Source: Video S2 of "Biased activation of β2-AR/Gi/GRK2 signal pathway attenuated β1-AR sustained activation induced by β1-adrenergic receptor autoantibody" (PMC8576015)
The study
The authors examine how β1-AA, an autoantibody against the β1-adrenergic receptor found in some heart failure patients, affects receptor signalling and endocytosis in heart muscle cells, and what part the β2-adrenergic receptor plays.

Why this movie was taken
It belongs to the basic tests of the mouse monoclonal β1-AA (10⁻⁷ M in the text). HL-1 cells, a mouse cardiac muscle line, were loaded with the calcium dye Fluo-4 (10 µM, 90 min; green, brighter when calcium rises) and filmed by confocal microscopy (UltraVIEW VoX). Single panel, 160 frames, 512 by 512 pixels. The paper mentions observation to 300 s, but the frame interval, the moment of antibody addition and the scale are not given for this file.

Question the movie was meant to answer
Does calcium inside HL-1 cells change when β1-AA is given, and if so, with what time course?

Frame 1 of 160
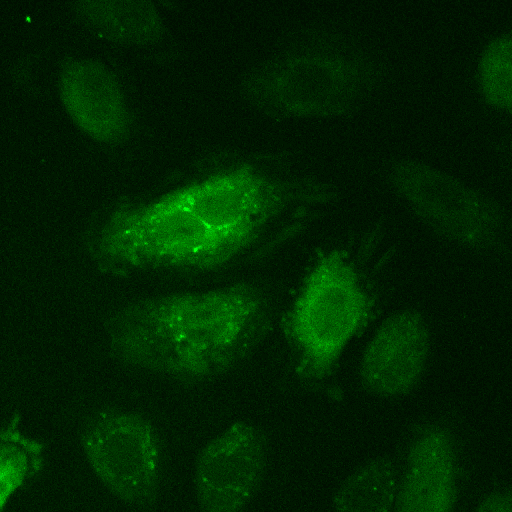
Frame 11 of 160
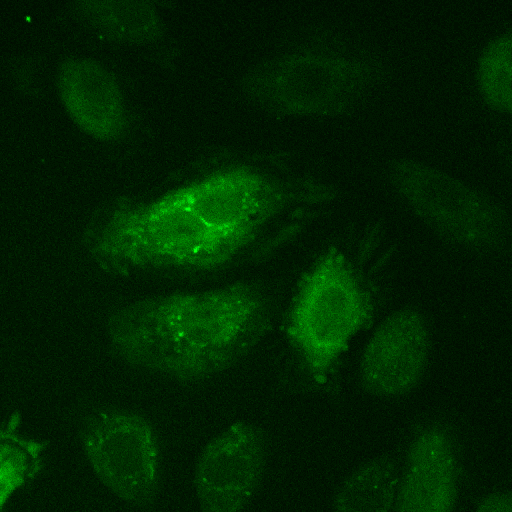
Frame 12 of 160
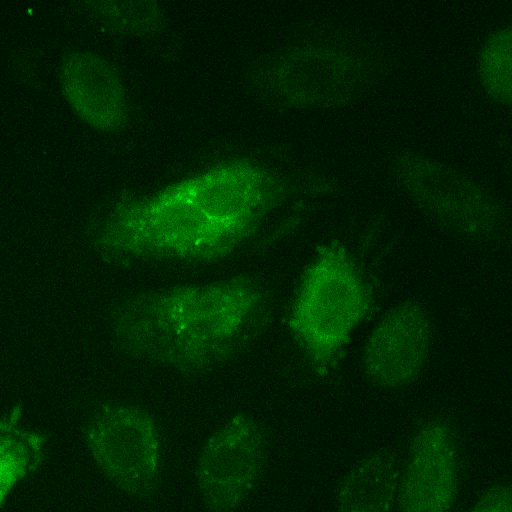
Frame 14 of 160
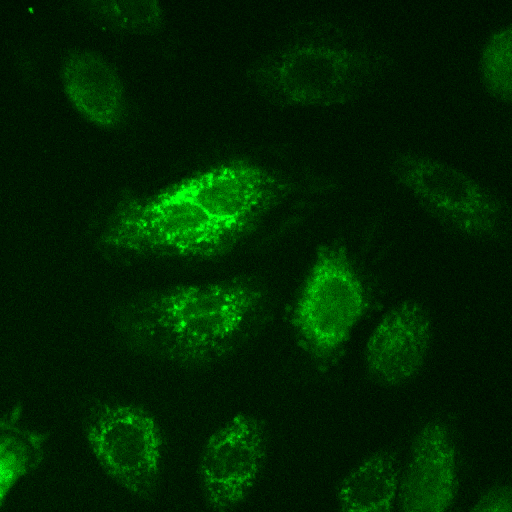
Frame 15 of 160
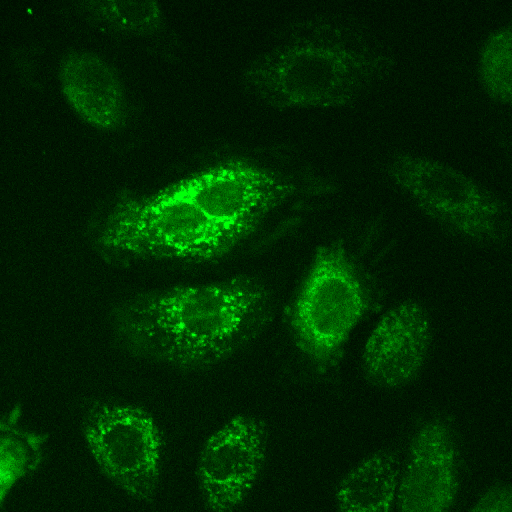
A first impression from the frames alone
Calcium dye brightens abruptly in organelle-like granules with little cytosolic rise, two frames after the dish moves. Seen: the field shifts and softens at frame 12. By frames 14-15 coarse granules have brightened strongly in separate cells at once. Nuclei rise only a little, and the thin processes only regain their frame 11 level. Known: a sustained cytosolic rise should also reach the nuclei and thin processes, and mitochondria or ER can hold Fluo-4 after long AM-ester loading. Inference: organelles holding dye may have taken up calcium after a cytosolic transient too brief to be caught, either from β1-AA or from mechanical stimulation by the addition. If so, whole-cell Fluo-4 intensity would mainly report organelle calcium in this assay. A changed optical section remains a partial alternative.

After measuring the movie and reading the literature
Heart-cell calcium dye brightens mainly in granules
In this one movie, just after the dish moved, the calcium dye brightened strongly in granules of all 11 well-framed heart-muscle cells but less in nuclei and not in thin cell edges, so the whole-cell signal here is partly an organelle signal whose identity and cause are untested.

What is untested comes first: no organelle marker, blocker, vehicle movie, z-stack or second β1-AA movie exists. Identity and cause are inferred from one field.

The first reader saw dye brighten mainly in granules after the dish moved. That is confirmed. The field jumps at frame 12 and thin basal processes lose focus by frame 13. Between frames 13 and 14 the displacement (8.25, 8.3 px) and process contrast (0.56, 0.56) did not change, yet granules brightened in 11 of 11 well-framed cells, using a mask chosen from later frames (z 8.5-33.5). Two of four cut-off edge regions also stepped; one bright granule-poor cell did not. Focus alone therefore does not explain the step, although it matters: spots already bright lost 12-47% of contrast when focus softened.

Other compartments moved less. Nuclear centres rose in 6 of 7 in the same frame and fell back partly by frame 17 in 7 of 7. Processes did not rise (0 of 4 groups). Nuclear rise was 6-73% of whole-cell rise in six cells. The first reader thought the cytosolic transient was missed; the nuclear rise may be it, but silent processes and possible out-of-focus granule light leave this open. Another result limits the claim: spots already bright before the event gained about as much as the whole cell, so the excess lies in previously dim puncta.

The best reading is calcium entering organelles, probably mitochondria (50%). Acidic vesicles and shape change remain possible. Whether β1-AA or the disturbance caused it cannot be told. Plotted IgG, peptide and ICI118551 traces lack the step, which favours the antibody slightly. In the norepinephrine movie 8 of 8 cells had no lasting granule rise, but their granules began bright. There the response occupies exactly two displaced frames, so it may be partly optical.

Raw signal in this movie returns to baseline by frame 55 and halves by the end. Corrected for early loss, 7 of 9 cells stay above baseline.

The paper shows whole-signal traces with similar steps and interprets them as cytosolic calcium. Mitochondrial calcium rise under β-adrenergic drive is known in cardiomyocytes (PMC8818789). What remains new is small: a granule-weighted Fluo-4 response in this autoantibody assay, mainly a caution about whole-cell intensity.

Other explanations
1. Changed optical section as main cause: 15%. For: 8 px jump, softened focus; contrast of already-bright spots fell 12-47% from frame 11 to 13 in the nine original cells, so focus does affect granules; in Video S1 displaced frames raised granularity 1.02-1.62-fold. Against: 13 to 14 step without displacement or process change; lasting rise in whole-cell means. It contributes to the 14 to 15 step. Process contrast gauges only the basal plane, so a z-stack is still needed.

2. Mechanical or vehicle trigger (same organelle signal): 45% as trigger. For: onset within two frames of the disturbance in 11 of 11 cells. Against: flat or falling plotted negative IgG, ECII and ICI118551 traces and no lasting rise in 8 of 8 cells of Video S1. Neither shows that the disturbance was matched.

3. Acidic vesicles, by calcium or pH: 20%. For: round perinuclear puncta, many previously dim. Against: nothing direct; untested.

4. Cytosolic calcium seen through uneven dye: 15%. For: already-bright spots gain about as the whole cell does. Against: nuclei gain less than whole cells in 6 of 6, processes do not exceed baseline.

5. Organelle swelling or fragmentation concentrating dye: 10% as sole cause. For: pre/post granule pattern correlation only 0.57-0.74 (0.84-0.93 before). Against: whole-cell signal also rises.

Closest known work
Nearest: PMC8818789 (opened). Rat cardiomyocytes with mitochondrial di-hydroRhod-2; isoproterenol raised mitochondrial fluorescence, with no significant change under Ru265 (P=0.08). Same: β-adrenergic drive with mitochondrial calcium rise. Differs: targeted dye, adult paced cells, small agonist. Left as new: only that a Fluo-4 response attributed to a β1-receptor autoantibody in HL-1 cells is weighted to granules in one movie.

PMC3473031 (opened): air-bubble contact in endothelial cells gave concurrent Fluo-4 and mitochondrial X-Rhod-1 rises (mitochondrial rise in 11 of 14). Same: physical disturbance can do it. Differs: separate dyes, cell type, no antibody.

PMC9604040 (opened): neuronal mitochondrial calcium lags and outlasts cytosolic surges. Differs: neurons, protein sensor.

PMC7181174 (not opened; opening seen): indicators can report organelle lumen.

PMC8576015 (source, opened): whole-cell traces only. Titles and openings from checks showed no organelle-resolved Fluo-4 response to this antibody.

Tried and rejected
Focus or drift as sole cause: judged unlikely from the 13-14 step. My earlier statement that granules hardly respond to focus is withdrawn: it held for spots chosen after the event, but already-bright spots lost 12-47% of contrast from frame 11 to 13.

Specks as focus gauge: the brightest stayed at 0.77-0.89 after frame 11; weaker ones were noisy. This supports a lasting plane change.

Clean cytosol-then-organelle delay: came out against. Both rise in frame 14, and thin processes do not rise (0 of 4).

"Continuously increased" legend: raw all-cell signal peaks at 1.28 (frame 15), returns to 1.00 at frame 55, ends at 0.50. Extrapolating the loss of frames 1-11 leaves frame 160 at 0.80-2.00; 7 of 9 cells stay above baseline and 2 do not, so persistence depends on the correction.

NE spike in Video S1: suspected, not proven, to be partly optical. It occupies the two displaced frames, gaps darken 12-15% and debris brightens 9%, but nuclei change by -3% to +30%, so a true calcium rise is not excluded.

